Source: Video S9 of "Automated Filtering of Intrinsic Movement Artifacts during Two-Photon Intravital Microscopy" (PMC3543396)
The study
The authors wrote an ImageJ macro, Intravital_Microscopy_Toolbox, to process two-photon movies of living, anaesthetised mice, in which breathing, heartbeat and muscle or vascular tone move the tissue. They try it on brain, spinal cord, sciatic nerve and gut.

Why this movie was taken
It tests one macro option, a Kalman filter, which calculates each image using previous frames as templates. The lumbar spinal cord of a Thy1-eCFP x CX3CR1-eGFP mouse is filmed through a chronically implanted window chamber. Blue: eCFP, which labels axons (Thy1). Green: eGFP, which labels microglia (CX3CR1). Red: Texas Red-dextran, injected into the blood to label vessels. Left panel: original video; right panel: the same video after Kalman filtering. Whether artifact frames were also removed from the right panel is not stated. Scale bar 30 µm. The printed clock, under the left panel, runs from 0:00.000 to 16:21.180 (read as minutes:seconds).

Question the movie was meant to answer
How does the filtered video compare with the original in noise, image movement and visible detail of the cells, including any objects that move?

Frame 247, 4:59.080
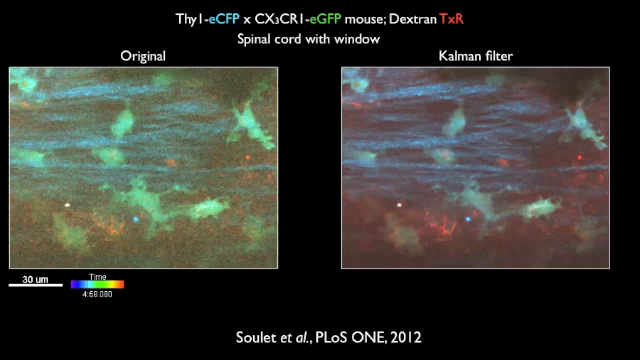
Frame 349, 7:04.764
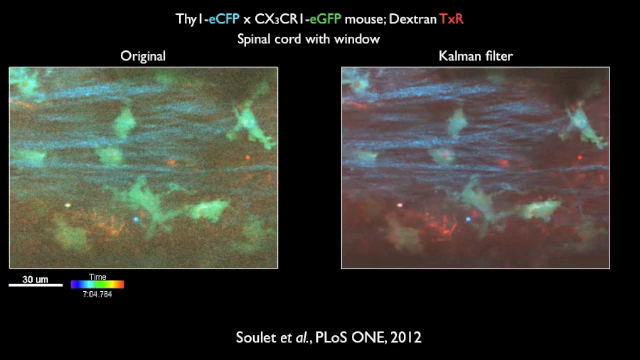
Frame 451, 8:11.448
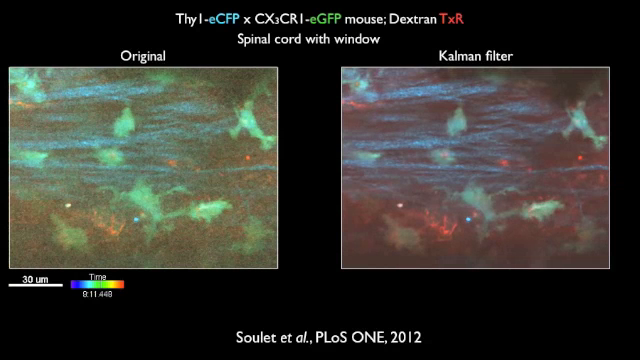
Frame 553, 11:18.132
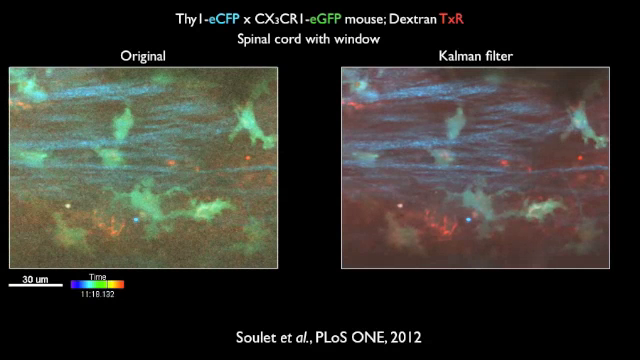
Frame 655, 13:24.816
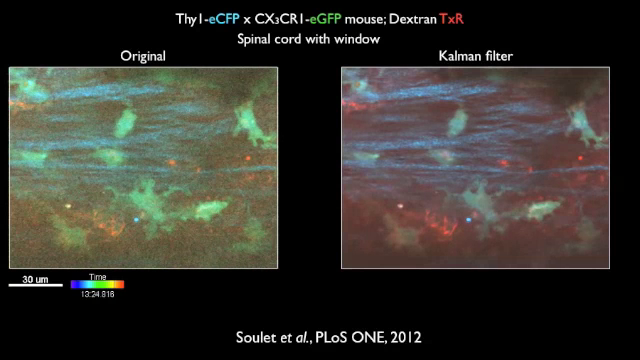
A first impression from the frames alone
One site on an anchored cell repeatedly builds curled or closed lobes. Seen: the large cell raises a lobe that curls round a dark gap near 4:59. It hooks again near 6:30 and flattens by about 9:11. It then splits into fingers, forms a loop at about 11:45-13:25, and closes another near 15:40. All of this arises from the same stretch of margin, while the cell body and its link to the neighbour stay put. Known: microglia can form transient phagocytic cups, and macrophages form macropinocytic ruffles. Inference: the site could be a lasting actin hotspot, fluid sampling biased toward the axons, or repeated failed attempts to engulf something unlabelled. The recurrence and fixed site are the unusual part. Uptake is not shown.

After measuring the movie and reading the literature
Anchored spinal-cord immune cell keeps reshaping one edge
In one movie of a living mouse spinal cord, one stationary immune cell pushed out lobes three times and partly withdrew them twice from the same stretch of its edge, much like the short-lived cups such cells are already known to make.

What cannot be tested comes first: the film is one optical plane without actin, fluid, myelin or cargo labels. Why the lobes form, and whether anything is engulfed, is unknown.

What is seen is one stationary CX3CR1-labelled cell in the lumbar spinal cord, joined to a neighbour, reshaping the edge that faces labelled axons. For four minutes the edge is rounded. It then rises three times and partly withdraws twice by the end of the film. A perforated lobe becomes a finger hooked to the right, shrinks, and is almost flat near nine minutes. Two fingers follow and roof over a gap, which opens to the left and closes again at 15:16-16:05. Only the second of these two closures is clearly above background by measurement: the first reached depths of 0.12-0.15, while five detections away from the gap reached 0.12-0.13. The first gap was also partly filled with signal.

The movement is not drift: tissue moved about 1.4 pixels and the tip about 13, roughly 7 um. Lobe changes did not track texture changes in axons or red structures, although a slow focus or bleaching trend exists.

The outline map requested by the first reader shows real concentration. The sector facing the axons had 2.5 times the median turnover and ranked first in four of four quarters. Against calling this unique, five of six mapped cells show directional bias after correction. In its favour, only this cell of the six held the same top sector throughout. The null does not control for cell shape, and preference for axons was not tested.

A fixed target is weakly supported. All eleven late gap detections fall within about two pixels, but cell signal filled that point at about 3:31-5:01 and 8:58, and the gap stayed open between the late closures. The red signal in the gap equals background. Failed engulfment, fluid sampling or a folded sheet are not excluded.

The source paper uses the film to demonstrate filtering. Passages read, Figures 2, 3 and S5, and the user guide do not report the behaviour; Figures 1 and S1-S4 were not opened. The nearest paper opened, PMC7250868, shows claw-like cups in spinal cord slices lasting 5.6-8.5 minutes on average, 15 per half hour in activated cells. What is left as new is the living animal and one edge reused for twelve minutes by one cell. PMC8410814 shows durable contacts at axonal nodes in vivo.

Verdict: a real example in one cell, most likely known cup-like activity. Repetition elsewhere is untested; stills of four other films showed none.

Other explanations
1. Repeated attempts on one fixed unlabelled object (about 10%). For: 11 of 11 late gap detections lie within about 2 px. Against: cell signal fills that spot at about 3:31-5:01 and 8:58 (0.8-0.98 of body); the early hook opens right and the later one left; between the two late closures the gap stayed open, so they are not independent returns. An object hidden by overlying cytoplasm is not excluded. Uptake untested.
2. Macropinocytosis or fluid sampling (about 5%). For: shape. Against: no inward-moving vesicle was noticed (not tracked), and red in the gap equals background (98 against 104). Fluid uptake untested.
3. Sheets or focus crossing the plane make the gaps (about 5% for the whole finding; more likely for the half-filled gap at 11:57-12:57). For: slow contrast trend, one plane. Against: texture stable over 30 s (correlation at least 0.89) and lobe change not monotonic. Not excluded without z-stacks.
4. Drift, codec or Kalman artefact (<1%): present in the original panel, drift 1.4 px.
Axon bias: untested. In 5 other cells the pooled top sector pointed elsewhere (240, 270, 240, 150 and 330 degrees), but distances to axons were not measured.

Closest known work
Nearest, opened: PMC7250868. CX3CR1-GFP microglia in mouse spinal cord slices make claw-like phagocytic cups from body or processes; one formed and retracted in about 4 min, means 5.6-8.5 min; 3 per 30 min in controls, 15 in activated cells. Same: tissue, reporter, shape, timescale. Left as new: living animal, axon-rich region, and one margin reused by one cell for about 12 min; recurrence at one point was not measured in the passages read.
Also opened in part: PMC8410814, in vivo dorsal spinal cord, durable microglial contacts at nodes of Ranvier. Same: lasting localised contact in vivo; differs: stable contacts at labelled nodes.
Not opened, abstracts only: PMC8355319 (macropinosomes from ruffles), PMC8042924 (Rac1 ruffles), PMC9674339 (zebrafish microglia).

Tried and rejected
Fixed-object test by gap position: the late gaps coincide, but the spot is filled at other times and the late gap is nearly continuous; not taken as proof. Closed-loop detector: 5 of 16 detections were elsewhere, so the first loop is not claimed from it. Unique hotspot: weakened, as 5 of 6 cells show corrected directional bias, though only this one kept 4 of 4 quarters. Focus explanation: not supported for the main movements, not excluded for gaps. First crop missed the upper margin. First drift run failed, and the whole-panel run was dominated by the fixed frame; redone inside the tissue. First right-panel alignment hit the search limit (r = 0.56); redone (r = 0.80). Automatic scale-bar measurement failed.

